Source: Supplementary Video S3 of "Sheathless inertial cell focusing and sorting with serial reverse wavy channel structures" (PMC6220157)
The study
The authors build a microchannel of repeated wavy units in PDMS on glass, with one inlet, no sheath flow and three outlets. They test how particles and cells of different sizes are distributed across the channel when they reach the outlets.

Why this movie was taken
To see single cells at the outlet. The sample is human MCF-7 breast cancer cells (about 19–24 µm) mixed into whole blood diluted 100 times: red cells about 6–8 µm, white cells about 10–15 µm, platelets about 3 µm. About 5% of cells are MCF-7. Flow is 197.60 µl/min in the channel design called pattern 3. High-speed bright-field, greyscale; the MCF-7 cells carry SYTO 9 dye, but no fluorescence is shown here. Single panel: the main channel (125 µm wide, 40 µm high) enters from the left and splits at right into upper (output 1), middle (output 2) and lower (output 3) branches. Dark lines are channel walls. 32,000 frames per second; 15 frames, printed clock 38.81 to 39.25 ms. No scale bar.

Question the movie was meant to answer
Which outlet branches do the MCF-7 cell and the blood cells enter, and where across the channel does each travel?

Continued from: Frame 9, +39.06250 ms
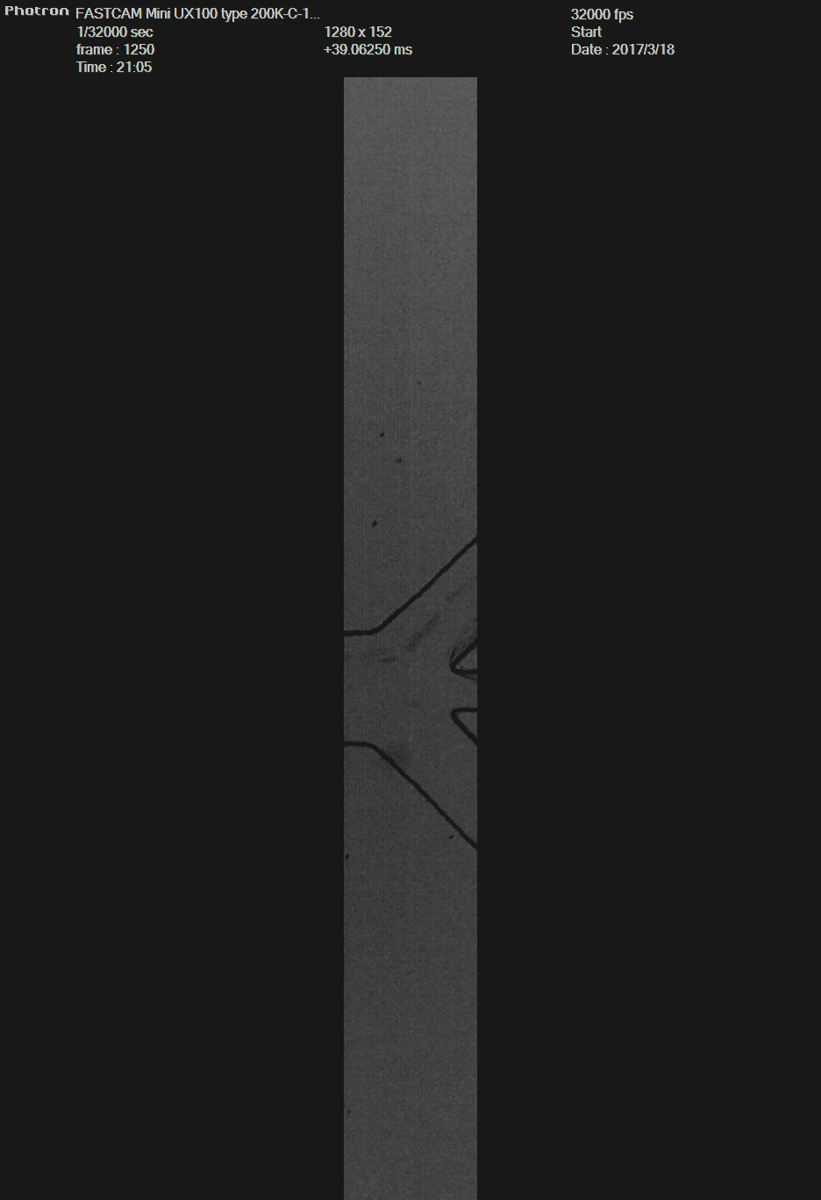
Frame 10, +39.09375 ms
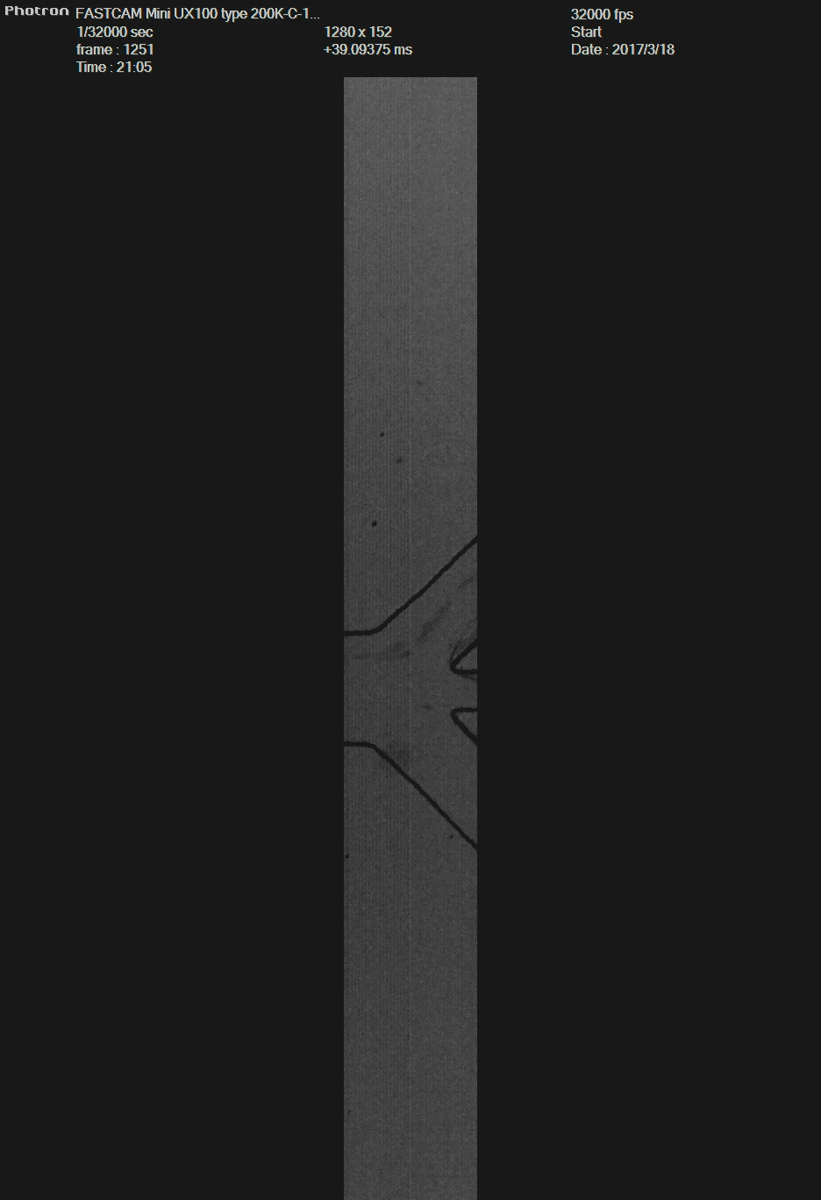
The small cell below the midline is slowing as it nears the flow-dividing point, where its final branch will be set. It advances about 14 µm, is roughly 28 µm short of the lower divider's tip, and looks more compact than before. Its width across the flow, about 8 µm, fits a red cell; it is too small for an MCF-7 cell and too large for a single platelet. It drifts only slightly farther from the midline, about 20 µm below it, and stays just on the middle side of the tip. That favours output 2, but the dividing streamline need not point straight at the tip, so output 3 is not excluded.

The upper lane keeps delivering blood cells to output 1. Those already turning move about 20 µm along the oblique wall. The next elongated smear advances about 18 µm and is just starting to bend, with a fainter one following at about 27 µm from the wall. The small cell at the upper divider joins that branch more slowly, about 8 µm per frame, because it hugs the inner wall. No MCF-7-sized body is in view.

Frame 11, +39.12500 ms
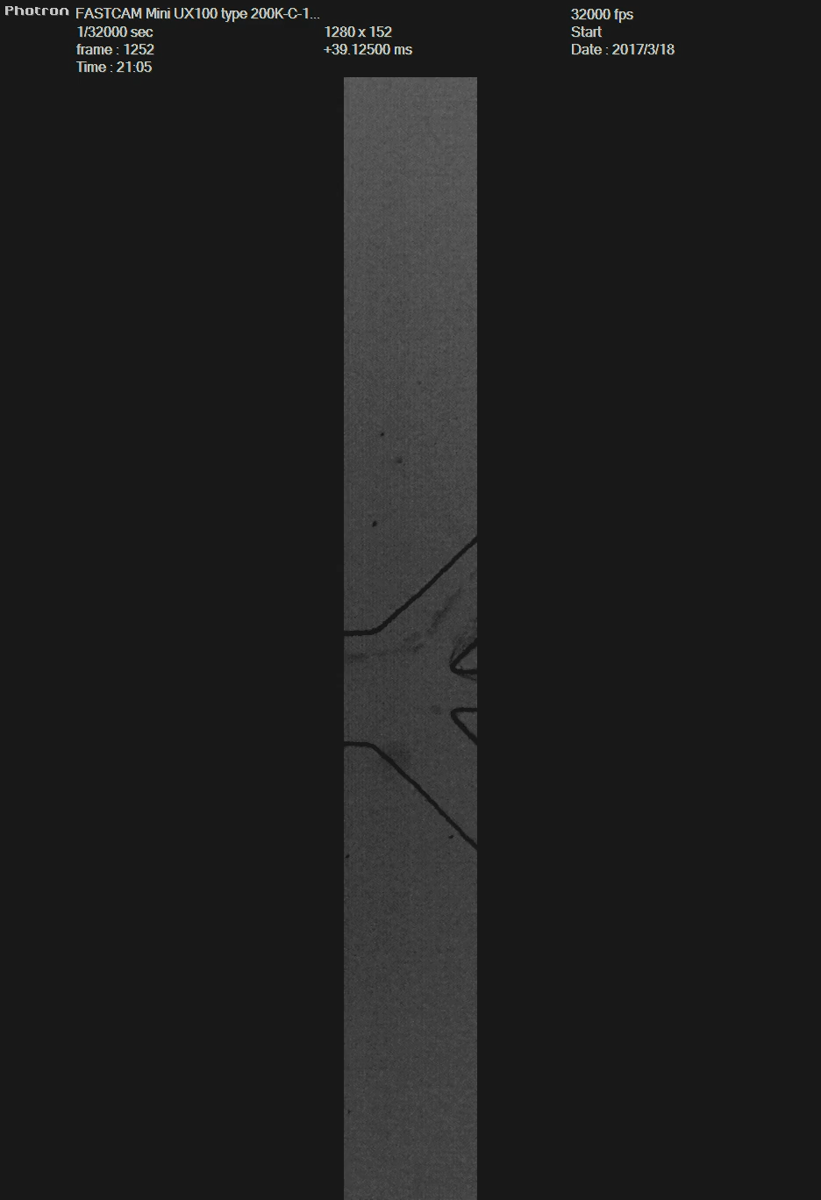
The small cell below the midline is now approaching the stagnation region in front of the lower divider, where flow slows before parting around the tip. Its steps have shortened from about 17 to 13–14 and now roughly 11 µm per frame, which fits a cell nearing a point where streamlines split. It lies about 17 µm short of the tip and 23 µm below the midline, level with the tip's inner edge. Its drift toward the divider weakens my preference for output 2: a difference of a few micrometres, about one cell width, could now decide the branch.

The upper lane behaves differently because its cells stay clear of a divider tip. The turning group is carried about 18 µm farther into output 1, and the next smear advances roughly 15 µm and starts to climb. Another smear follows about 27 µm from the wall, so this lane remains supplied. The cell that met the upper divider shows the cost of a central path: it is now about 30 µm beyond that tip, inside output 1, but moves only about 9 µm per frame, half the lane's pace. No MCF-7-sized body is in view.

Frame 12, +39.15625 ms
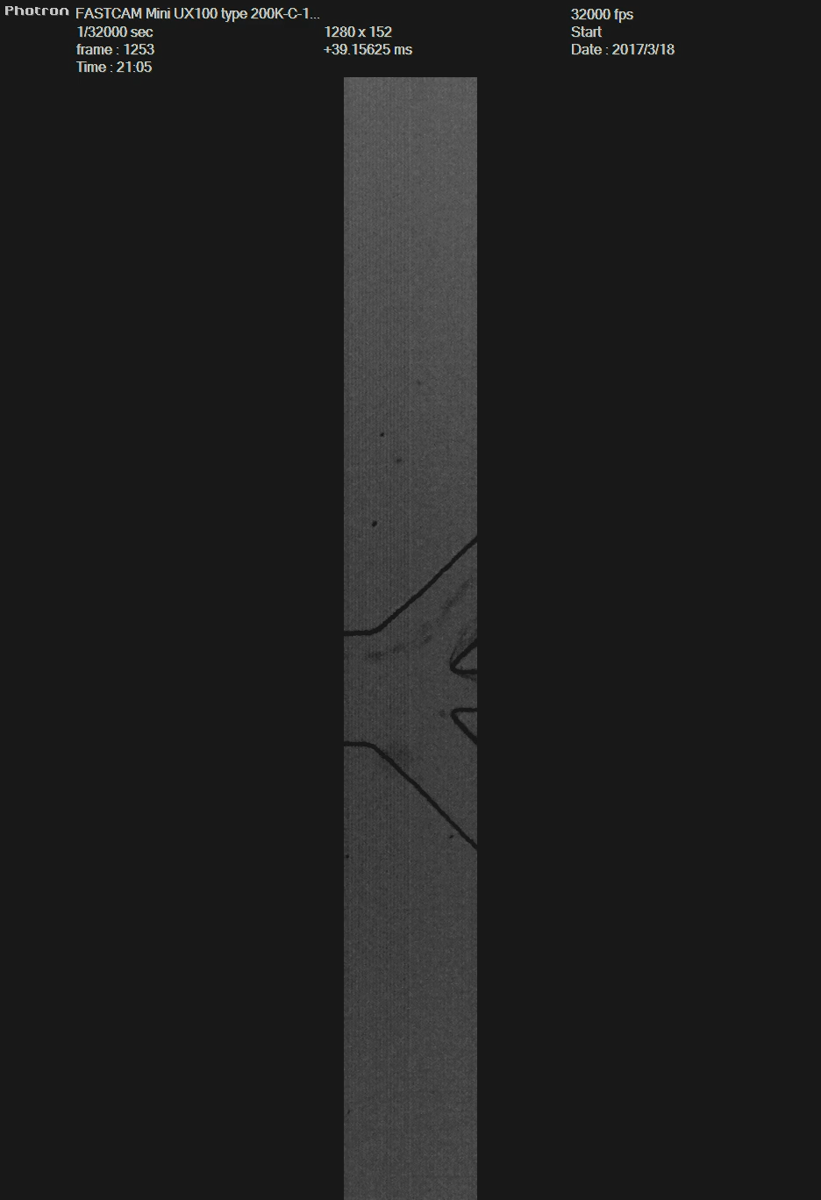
The small cell below the midline is now almost in the stagnation region ahead of the lower divider, where the flow pushing it forward is being turned sideways. Its forward step falls again, to about 7–8 µm, while its sideways drift grows to about 5 µm, leaving it roughly 9 µm from the divider and level with the tip. That makes output 3 at least as likely as output 2, so my early preference for output 2 no longer holds. The cell may also touch the tip briefly, because its own width is comparable to the distance separating the two paths.

The upper-lane cells, clear of any divider, keep moving quickly: the leading group travels about 15 µm farther into output 1, and smears behind it advance about 15–20 µm along the same curve. The last one, about 25 µm from the wall, has no obvious follower, so cell arrival is probably intermittent in this dilute blood. The small cell that rounded the upper divider keeps sliding along the inner side of output 1 at about 8 µm per frame. No MCF-7-sized body is in view.

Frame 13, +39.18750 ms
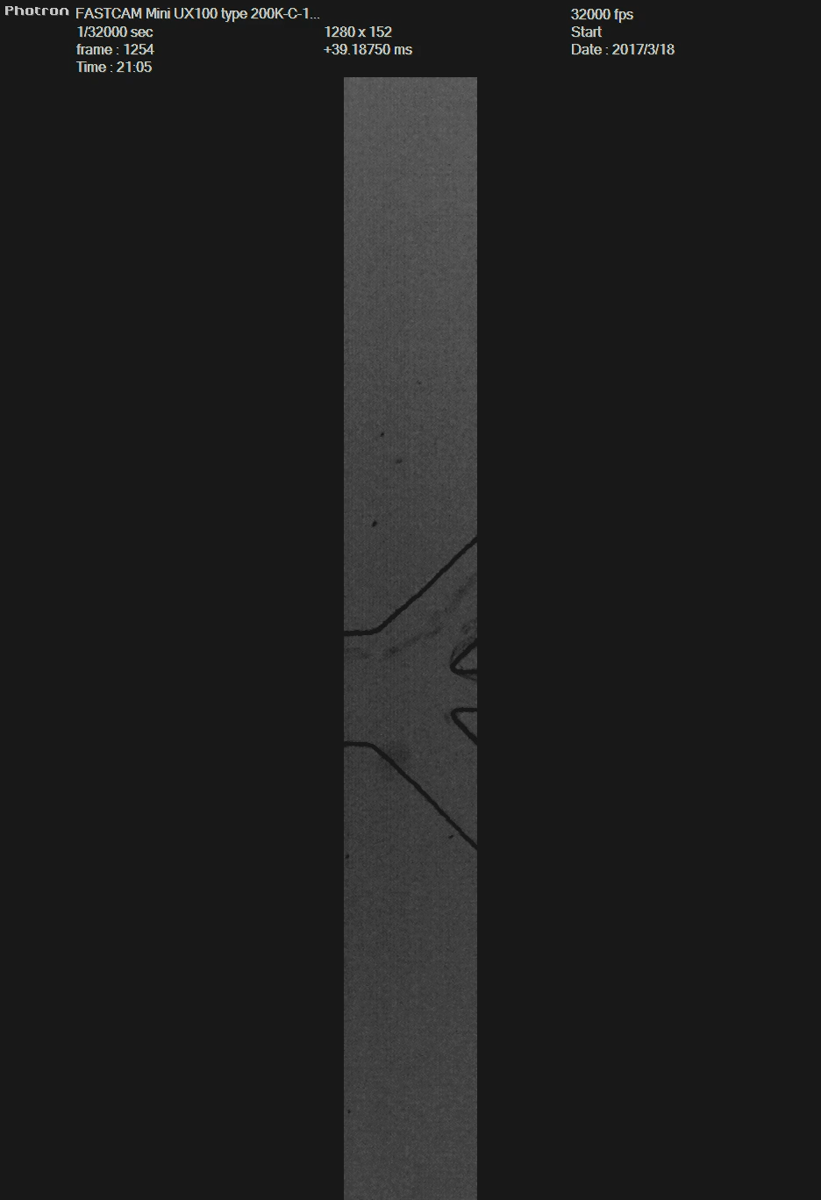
The small cell below the midline has reached the lower divider, where the oncoming flow stagnates and splits. It moves about 7 µm, its smallest step so far, and its outline now lies against the tip, slightly on the output 3 side. That tips the balance toward output 3, but the cell has not entered a branch. Contact with the wall is possible, since the cell's edge and the tip cannot be told apart here. If it touches, its size and softness, as well as its original streamline, could influence which way it slips off. In red-cell networks under far slower flow, cells travelling near the dividing surface can linger at an apex through such contact (PMC11480766), but this cell is still moving at roughly 0.2 m/s, so lingering is not evident.

The upper-lane cells avoid this slow region: the last smear advances roughly 19 µm and begins to turn, while others continue up into output 1. A new faint smear enters about 20 µm from the upper wall, so the gap behind that cell was brief and the lane is still supplied. The small cell from the upper divider moves on about 6 µm along the inner side of output 1. No MCF-7-sized body is in view.

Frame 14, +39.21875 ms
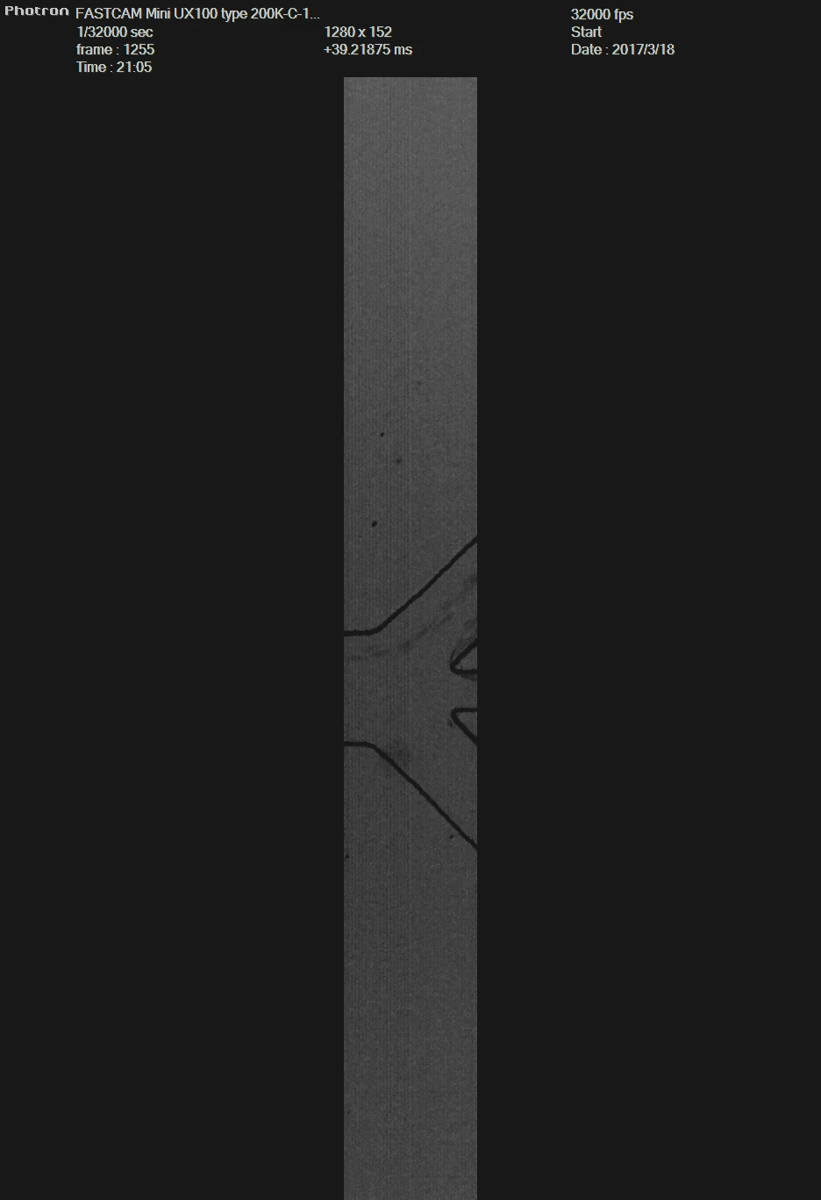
The small cell at the lower divider is now carried around the tip onto its output 3 side, as the flow parts there. It moves about 8 µm, slightly more than in the last frame, and turns to follow the divider's outer face, with its centre about 10 µm beyond the tip. Having passed the dividing point on that side, it is being drawn into output 3. It never stopped, so the slow step at the tip fits passage through stagnating flow, and nothing shows sticking; whether it touched or deformed is unresolved.

Cells in the upper lane continue to bypass this slow region. Smears already turning advance roughly 18–20 µm along the curve into output 1, and the smear that had just entered moves on about 20 µm from the upper wall with another close behind. These cells now form a nearly continuous curved trail, supporting a shared upstream lane rather than isolated passages. The small cell on the inner side of output 1 lags them at 7–8 µm per frame, the counterpart of the cell now rounding the lower divider. No MCF-7-sized body is in view.

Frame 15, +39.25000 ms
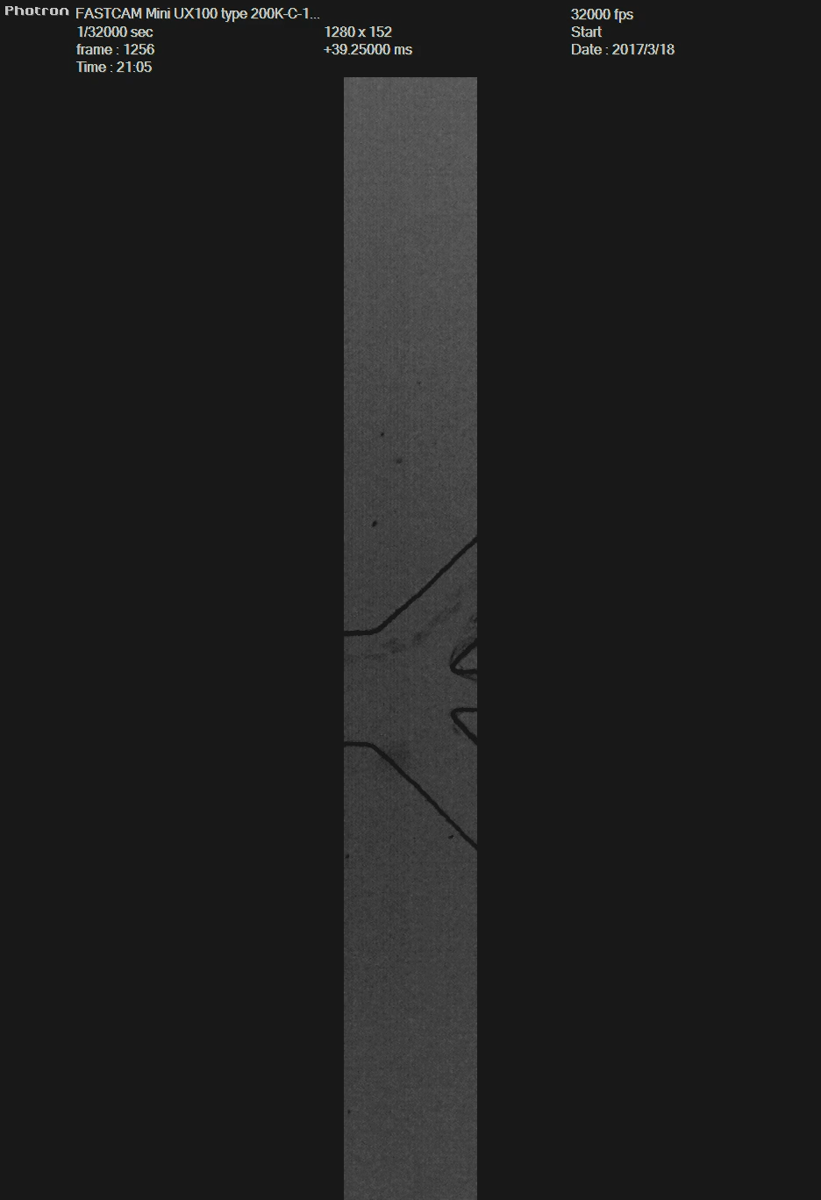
The small cell at the lower divider has entered the mouth of output 3. It moves about 9–10 µm along the divider's outer side, its second increase in a row, and lies nearly 20 µm beyond the tip, close against the wall. Regaining speed past the tip is what a cell leaving stagnating flow should do, and it argues against sticking.

The upper-lane blood cells move faster, roughly 15–20 µm along the curve toward output 1. They now look like separate clumps, so the nearly continuous trail I described last frame was probably partly motion blur. The small cell from the upper divider has travelled almost 60 µm along the inner side of output 1.

Over these 0.44 ms, most visible blood cells took the upper lane to output 1. Two small cells on either side of the midline met the dividers and went to outputs 1 and 3. The one body of MCF-7 size, about 20 µm wide, travelled within 5 µm of the midline into output 2. That fits lateral positioning upstream by size, but it is one passage; the SYTO 9 signal would be needed to exclude a tight group of blood cells.

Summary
Cells here do not choose an outlet. Lift and curved-channel secondary flow, known from other work (PMC7280964), probably set each cell's lateral position upstream, and the widening junction then turns position into branch. From 38.81 ms to the end, blood cells repeatedly followed a lane about 15–35 µm from the upper wall and curved into output 1, with short gaps between arrivals. One larger body, about 20 µm across at 38.91 ms, travelled roughly 58 µm from the upper wall, close to the midline, and was between the dividers in output 2 by 39.00 ms. A small cell on its flank met the upper divider at 39.00 ms, slowed to about 4 µm per frame, then slid into output 1. Another left the main channel just below the midline, slowed from about 17 to 7 µm per frame at the lower divider (39.19 ms), sped up again and had entered the mouth of output 3 by 39.25 ms.

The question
Mostly, for this short passage. Most visible blood cells ran in the lane nearer the upper wall and entered output 1; one small cell below the midline entered output 3. The probable MCF-7 cell is the large midline body, which entered output 2. Its size, about 20 µm after allowing for blur, fits. So does a companion fluorescence movie of the study, in which a labelled stream, probably MCF-7, runs along the midline into output 2 while a fainter unlabelled band about a fifth of the width from the upper wall enters output 1. The body's patchy outline cannot exclude clustered blood cells, because fluorescence is absent here. One passage cannot give outlet fractions.

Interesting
1. Blood cells crowd the upper lane while the lower half stays nearly empty. One-sided secondary flow from the wavy units could do this, or chance arrival. In another companion movie, probably of beads, one population forms two lanes, near the upper and lower walls, while another forms one lane on the upper side. So a one-sided lane is possible but not the rule. Moderately sure of the pattern, unsure of the cause. Test: record thousands of cells, vary flow rate, and mirror the channel.

2. Output 2 seems to draw only a narrow central band. A small cell about 12 µm below the midline was lost to output 3, and one about 22 µm above it to output 1, whereas equal thirds would reach about 21 µm either side. Small positional shifts could therefore change a cell's fate, and an MCF-7 cell must stay well centred. Low to moderate confidence, from two cells. Test: trace streamlines with 1 µm beads and weigh each outlet's flow.

3. Divider tips are where cells slow and may be lost. Both small cells slowed there yet moved on, but stationary material coats the upper divider, and labelled material clings to both dividers in the companion movie. Adhesion of cells that hit a tip, or debris, could explain it; a coating might also shift the split. Low confidence in the cause. Test: coat the walls against adhesion and follow the deposit and outlet purity over time.

